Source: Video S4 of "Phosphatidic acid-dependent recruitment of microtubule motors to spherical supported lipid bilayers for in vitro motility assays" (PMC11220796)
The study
The authors wrap latex beads in a lipid membrane of chosen composition (spherical supported lipid bilayers, SSLBs), incubate them with motor-enriched extracts, and use an optical trap to place single beads on microtubules in a flow chamber. They ask how a rare lipid, phosphatidic acid (PA), affects motor activity on a membrane.

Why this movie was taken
It is an example of a bead with the trap switched off. No cells are present. The 500 nm bead carries 95% phosphatidylcholine and 5% PA, and was incubated with rat brain extract; microtubules polymerised in vitro are stuck to the coverslip, and ATP is supplied. Single panel; the methods describe differential interference contrast imaging. No fluorescent marker is described for this movie. Acquired at 30 frames per second; no clock printed. Scale bar 1 µm.

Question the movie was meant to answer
What does the bead do once free of the trap: does its position change, and if so along what path, how steadily and how far?

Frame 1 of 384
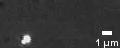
This system is a minimal artificial organelle: a 500 nm latex bead wrapped in a lipid bilayer, mostly phosphatidylcholine with 5% phosphatidic acid (PA), which carries whatever motors it took up from rat brain extract. PA has a small, negatively charged headgroup, and in other work kinesin-1 binds it on liver lipid droplets [PMC13187734]. Brain extract can also supply dynein and adaptor proteins, so the motor on this bead cannot be identified by eye. A motor bound to both the membrane and a microtubule would hydrolyse ATP and step along the lattice in 8 nm increments, pulling the bead toward one end. In a fluid bilayer, motors can probably also drift and gather at the contact site.

With the trap off, a bead held by active motors should follow a line, a tethered inactive one should jiggle in place, and an unbound one should diffuse away.

For now the bead sits alone, with clear space on one side into which it could travel. It looks broader than 500 nm because of optical blur. Its small side lobe is almost certainly optical, since a different bead in the study's sister movie carries the same lobe at the same angle; it cannot report rolling. The microtubule is not discernible, so one frame cannot show whether the bead is attached or its motors are engaged.

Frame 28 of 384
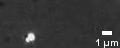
The bead is now probably being walked along a microtubule by at least one engaged motor. Over about 0.9 s it advances roughly 0.5 µm, mostly in small forward increments with one brief back-swing of under 0.1 µm, while faint fixed marks on the coverslip stay put, which argues against stage drift. A free 500 nm bead in water would typically wander more than a micrometre in that time, in random directions, so this short, persistent advance suggests a tethered bead under directed pull. Residual flow is not yet excluded, because the track itself is not visible and the path is still short.

The mean speed, about 0.5 µm/s, would correspond to some 60 net steps of 8 nm. Kinesin-1 moves at similar speeds in vitro, but dynein can too, and without microtubule polarity the motor remains unidentified.

The side lobe travels with the bead at a fixed angle, as an optical feature would, so it cannot show whether the bead rolls as it goes.

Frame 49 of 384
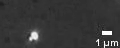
The bead is still being carried the same way, but in a stop-and-go fashion, as expected of a small number of engaged motors. For roughly the first 0.25 s it hardly advances and shifts partly sideways by less than 0.1 µm. It then moves about 0.25 µm in a third of a second, near 0.8 µm/s, before slowing again. The net gain is about 0.37 µm in 0.7 s, so the average stays near 0.5 µm/s.

This unevenness weakens the case for steady flow, although flow acting on an intermittently sticking bead could look similar. The hesitation could be a motor stalling briefly or rebinding, or thermal swing of the bead on its flexible tether masking steady stepping. The bead does not diffuse off during it, so at least one attachment probably held.

The optical side lobe shrinks toward the end, perhaps because the bead's height above the coverslip changes slightly and alters its focus. Motor identity remains open.

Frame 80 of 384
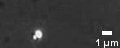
The bead is still attached and moving the same way, with a slow start followed by a steadier run. It gains about 0.43 µm in 1.0 s, near 0.4 µm/s on average. For the first half second it creeps forward, then shifts about 0.1 µm mostly sideways with little headway. After that it advances at roughly 0.5 to 0.6 µm/s, without visible reversal.

The sideways offset persists during the run, so it is probably more than a brief thermal swing. The bead may have pivoted to a new position around the microtubule, engaged a different motor on its membrane, or followed a bend in the unseen track. A switch between neighbouring protofilaments alone would be too small.

The total is now about 1.2 µm in 2.6 s, around the average run of a single kinesin-1 in other assays, so one motor could still suffice. The optical lobe soon regains its earlier look, so any height change was brief.

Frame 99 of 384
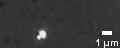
The bead is still being hauled forward without a visible break, and its engaged motor or motors keep an even pace. It gains about 0.4 µm in 0.63 s, near 0.6 µm/s, and the first and second halves of the run proceed at almost the same speed, a little above the average so far. That would be nearly 50 net steps of 8 nm. Drag on a bead this small in water is far below a single motor's stall force, so the earlier slow spells are more likely brief pauses in stepping or a second motor resisting than viscous load, and here neither seems to intervene.

The bead also swings sideways: it drifts out by a little under 0.1 µm, then comes back past where it began by a similar amount, without losing pace. A flexible tether lets a bead fluctuate around its track in this way.

The total is now about 1.6 µm in 3.3 s. If run lengths are exponential with a mean near 1 µm, one kinesin-1 would get this far about one time in five, so cooperation between motors is plausible but not shown.

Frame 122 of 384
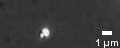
The bead is still being towed by at least one engaged motor, gaining about 0.37 µm in 0.77 s, near 0.5 µm/s as before, but its path now bends in a way stepping alone would not give. Over the first quarter second it shifts about 0.14 µm at a steep angle to its later heading. It then runs nearly straight for about 0.23 µm, at roughly 0.6 µm/s, before a smaller oblique shift at the end.

Microtubules are too stiff to turn this sharply over such a short distance, so the early shift is more likely the bead swinging on its tether, or attachments changing under it. Whether the bead also rotates cannot be told, because nothing on its surface marks its orientation.

The total is now about 2 µm in 4 s. Under the same run-length assumption, a lone kinesin-1 would get this far about one time in seven, which makes motor teamwork or rapid rebinding somewhat more plausible.

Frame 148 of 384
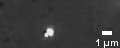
The motors keep pulling the bead along the same line, adding about 0.45 µm in 0.87 s, so the pace is still near 0.5 µm/s. Two runs of roughly 0.6 µm/s are separated by a lull of about 0.2 s, in which the bead makes almost no headway but does not come loose or slip back. At 8 nm per step, each run would take some 20 to 30 net steps. The lull is most simply a pause in stepping: a tethered bead this small should explore its tether within tens of milliseconds, so thermal swing alone should not hide steps for that long.

The bead also drifts sideways by nearly 0.1 µm early on and largely returns by the end. A pivot on a tether tens of nanometres long could allow this, so it fits a swinging cargo better than a lasting bend in the track.

The total is now about 2.5 µm in 4.9 s, a distance a lone kinesin-1 would reach about one time in twelve under the earlier assumption. An example movie may have been chosen for its long run, however, so those odds support teamwork only weakly.

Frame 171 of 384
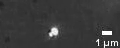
The motors now carry the bead about 0.43 µm in 0.77 s, near 0.56 µm/s, slightly quicker than the average so far and without a full pause or backslip. The bead advances at about 0.45 µm/s for the first half second, then nearly 0.8 µm/s. That faster pace resembles kinesin-1 with ample ATP in other assays, so the slower phase may reflect a second attached motor lagging or brief waits between steps. The difference is only about 0.1 µm, however, within the bead's possible swing on its tether.

The path is straighter this time, with only a slight sideways drift, consistent with a straight track.

Brownian rotation would turn a free bead of this size within a fraction of a second, and several attachments at once should restrain it. The smooth bead carries no mark that would reveal rotation, so the number of attachments stays open. Total travel is about 2.9 µm in 5.7 s.

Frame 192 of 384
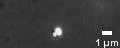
The engaged motors keep hauling the bead the same way, gaining about 0.37 µm in 0.7 s, still close to 0.5 µm/s. Progress is fairly even for almost half a second, near 0.6 µm/s. The bead then nearly stalls for about 0.13 s while shifting sideways by roughly 0.05 µm, and resumes at a similar pace. This resembles the earlier lull: the motor may have paused, or the bead may have swung on its tether and hidden a few steps.

A faint out-of-focus glow, probably an unattached particle in the solution above, has come into view ahead of the bead and drifts the opposite way. If flow were carrying the bead, loose material should tend to go with it, so this favours motor pulling.

Over about 3.3 µm in 6.4 s, the bead has made no obvious backward run. Brain extract can supply both kinesin and dynein, and vesicles carrying both motors reverse often in a reconstituted system [PMC10662051]. The one-way travel suggests that motors of one polarity dominate here, though it does not reveal which. The unchanged average speed also gives no sign of ATP running short or of growing resistance.

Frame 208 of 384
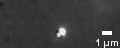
The engaged motors now give the bead one of its longest fast stretches, carrying it about 0.4 µm in 0.53 s, or roughly 0.75 µm/s, compared with the earlier average near 0.5 µm/s. The bead advances throughout: quickly at first, at about 0.55 µm/s in the middle, then at 0.8 to 0.9 µm/s over the last quarter second. It makes no clear lull or backslip, and its path is nearly straight with little sideways swing.

This is about 50 net steps of 8 nm, close to kinesin-1's speed with ample ATP in other assays, although that does not identify the motor. The lower average may therefore come partly from pauses or from a second motor holding the bead back, rather than from a slow stepping rate. The gain over the average is only about 0.13 µm, however, so forward swing on the tether could supply part of it. Total travel is about 3.7 µm in 6.9 s.

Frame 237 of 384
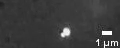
The engaged motors do not sustain the last fast burst. They carry the bead about 0.4 µm in 0.97 s, near 0.4 µm/s, in short runs broken by two lulls. The bead gains nearly 0.1 µm at once, halts for almost 0.2 s with a back-swing of only about 0.03 µm, and makes a short hop. It then creeps less than 0.1 µm over the next half second. Finally it jumps about 0.15 µm within 0.17 s, near 0.9 µm/s, while recovering a sideways offset of roughly 0.1 µm.

A tethered bead this small should explore its tether's reach within tens of milliseconds, so thermal swing alone poorly explains a half-second lull, and perhaps some earlier ones. More likely, stepping slowed, or a trailing motor or sticky contact held the bead back and then let go, allowing it to swing forward toward a leading motor. The lurch is therefore not a reliable stepping speed. Lull and lurch together average only about 0.4 µm/s, so some real slowing is likely.

Total travel is about 4.1 µm in 7.9 s, still without a backward run.

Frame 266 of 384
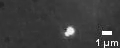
The engaged motors keep towing the bead the same way, but still slowly: it gains about 0.4 µm in 0.97 s, near 0.42 µm/s. After the earlier lurch, the bead barely advances for about 0.17 s, then moves at roughly 0.4 µm/s for 0.6 s and ends faster, near 0.7 µm/s. Lurch and pause together average between 0.5 and 0.6 µm/s, an ordinary pace, which supports reading the lurch as the bead swinging toward a motor already ahead rather than faster stepping.

The bead also shifts sideways by more than 0.1 µm midway and keeps part of that offset, perhaps because its attachments rearranged. Its outline broadens slightly and the optical lobe partly merges into it, which suggests a small change in height.

Two slower intervals in a row could reflect a second motor holding the bead back, but similar slowness early on was followed by recovery, so they do not show lasting decline. After about 4.5 µm in 8.8 s, a lone kinesin-1 would get this far only about 1% of the time under the earlier assumption, favouring teamwork or rebinding, with the same selection caveat.

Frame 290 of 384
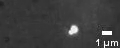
The motors recover a fast pace and then pause while the bead resettles on its track. It gains about 0.4 µm in 0.8 s, back near 0.5 µm/s, so the two slower intervals were not the start of a decline. For the first 0.4 s it runs at roughly 0.75 µm/s, close to the earlier fast stretches. It then makes almost no headway for about 0.27 s while shifting sideways by some 0.12 µm, and moves on at about 0.5 µm/s with that offset kept.

Lulls have coincided with sideways shifts several times now. This pattern suggests that some are changes in attachment: one motor lets go or another binds, and the bead pivots around the microtubule. In a fluid bilayer, a motor's anchor could also slide along the bead surface. A track bend could explain the offset but not the halt.

Total travel is about 4.9 µm in 9.6 s, still without an obvious backward run.

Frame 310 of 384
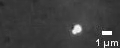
The engaged motors settle back into a fairly even tow after the last halt, carrying the bead about 0.36 µm in 0.67 s, near 0.55 µm/s. The bead advances at about 0.6 µm/s for a third of a second, slows for only about 0.1 s, then resumes at a similar pace without slipping back. The slow moment is too brief and small to separate from thermal swing on the tether. The sideways shift is also slight, roughly 0.06 µm, as expected on a straight track.

If attachments did change during the previous halt, the bead kept its direction and ordinary speed afterward. That fits a motor of the same polarity still driving it. Speed cannot count the motors, however: in other lightly loaded kinesin assays, adding motors lengthens runs far more than it changes speed. Distance is therefore the better clue to teamwork, and the bead has now covered about 5.3 µm in 10.3 s without an obvious reversal or release.

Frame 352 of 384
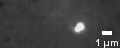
The engaged motors carry the bead on briefly and then stop making headway, while its attachment seems to change. It advances about 0.25 µm in the first half second, at the usual 0.5 µm/s, then gains less than 0.1 µm over the next 0.9 s, its longest halt so far. During the last 0.7 s it shifts gradually sideways by about 0.2 µm without returning.

The bead's outline also broadens and its optical lobe merges into it, suggesting a height change, although haze from the out-of-focus particle now passing alongside may add to this. That particle still drifts the opposite way. A bead this small feels only femtonewtons of drag at such speeds, so flow strong enough to stall a motor is implausible. A free bead would probably wander a micrometre or more in this time, so some tether still holds.

The sideways drift is too slow and persistent for simple thermal swing; more likely the bead is pivoting around the microtubule as some attachments release or rebind. The motors may have met an obstacle, a crossing filament or the microtubule's end, or a sticky contact may hold the bead; the unseen track leaves these open. Fuel exhaustion is unlikely to act this abruptly. Forward travel is about 5.6 µm in 11.7 s.

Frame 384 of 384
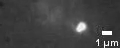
The engaged motors pull the bead slightly farther, then lose headway again, so the last halt was not a fixed stop at that point. The bead gains roughly 0.2 µm in the first two thirds of a second, near 0.3 µm/s, then stays within a few hundredths of a micrometre for the last 0.4 s. It swings sideways by about 0.15 µm and partly returns, but does not diffuse off, so a tether still holds.

This brief restart weakens the idea that the earlier halt was the microtubule's end. An obstacle, a sticky contact or opposing motors could explain both halts, and the track may end here; the movie stops before this can be settled.

The out-of-focus particle meanwhile moves more than a micrometre the opposite way, further evidence that the bead was not simply carried by flow.

Overall, the bead has travelled about 5.7 µm in 12.8 s, nearly one-way and stop-and-go, averaging 0.45 µm/s. That supports motor-driven transport, probably with teamwork or rebinding. It cannot identify the motor or show that PA was required, since this movie contains no PA-free bead.

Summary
A latex bead wrapped in a lipid bilayer with 5% PA serves as an artificial organelle. Motors taken up from brain extract probably link its membrane to a microtubule and use ATP to step along it. In a fluid bilayer, their anchors can probably slide and gather at the contact.

The bead's movement fits this tow. It advanced about 1.6 µm by 3.3 s, 3.2 µm by 6.4 s and 4.4 µm by 8.8 s, near 0.5 µm/s throughout. Faster stretches alternated with lulls of 0.2 to 0.5 s, some with sideways shifts, as expected if motors paused or attachments changed. From about 11 s the bead twice nearly stalled, with a brief restart between, while its outline broadened, but it did not diffuse away.

Net displacement was about 5.6 µm in 12.8 s, or about 5.7 µm summed along the path. This distance favours several motors or rapid rebinding, although a long example may have been selected.

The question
The movie answers this clearly for the path, but only partly for the cause and final distance. Once free, the bead travels one way; its largest backward swings, under 0.1 µm, are no more than tether slack. Frames 1, 99, 192 and 266 show it progressively farther along, and 384 shows it still held at the end. Its positions lie within about 0.25 µm of a straight line, with a gentle S-shaped bend. Progress is stop-and-go, near 0.5 µm/s until about frame 325 and below 0.1 µm/s after it. The movie ends without release, so 5.6 µm is a minimum run.

Motor transport is the best explanation. Flow is unlikely, because a faint out-of-focus particle drifts several micrometres the opposite way while the bead advances. The unseen microtubule and unidentified motor prevent any conclusion about which motor acts, and one bead cannot show PA's role.

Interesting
1. Sideways shifts tend to be larger during lulls, most clearly in frames 266–290 and 310–352, although some lulls show almost none. One motor may release while another binds, making the bead pivot around the microtubule. Confidence is moderate for the pairing, low for the cause. Varying motor density while tracking beads in three dimensions would test this.

2. The path bends gently: it veers to one side, then back until about frame 245–280, then veers out again. The microtubule may curve, or the motors may follow a twisted lattice partway around it. Confidence is moderate for the bend, low for twist. Fluorescent microtubules, or microtubules suspended above the glass with known protofilament number, would separate these.

3. The bead in the sister movie, probably the one lacking PA, also travels: about 3 µm in 16 s if filmed at the same frame rate, with a slow stretch of several seconds. Its average, near 0.2 µm/s, is under half that of this bead, so PA may not be strictly needed for motion but could affect how often motors engage. Confidence is low, with one bead each, that movie's identity inferred from file order, and track polarity unknown. Many beads of each kind on polarity-marked microtubules would test it. Both beads show the same side lobe at the same angle, so the lobe is optical and says nothing about rolling.

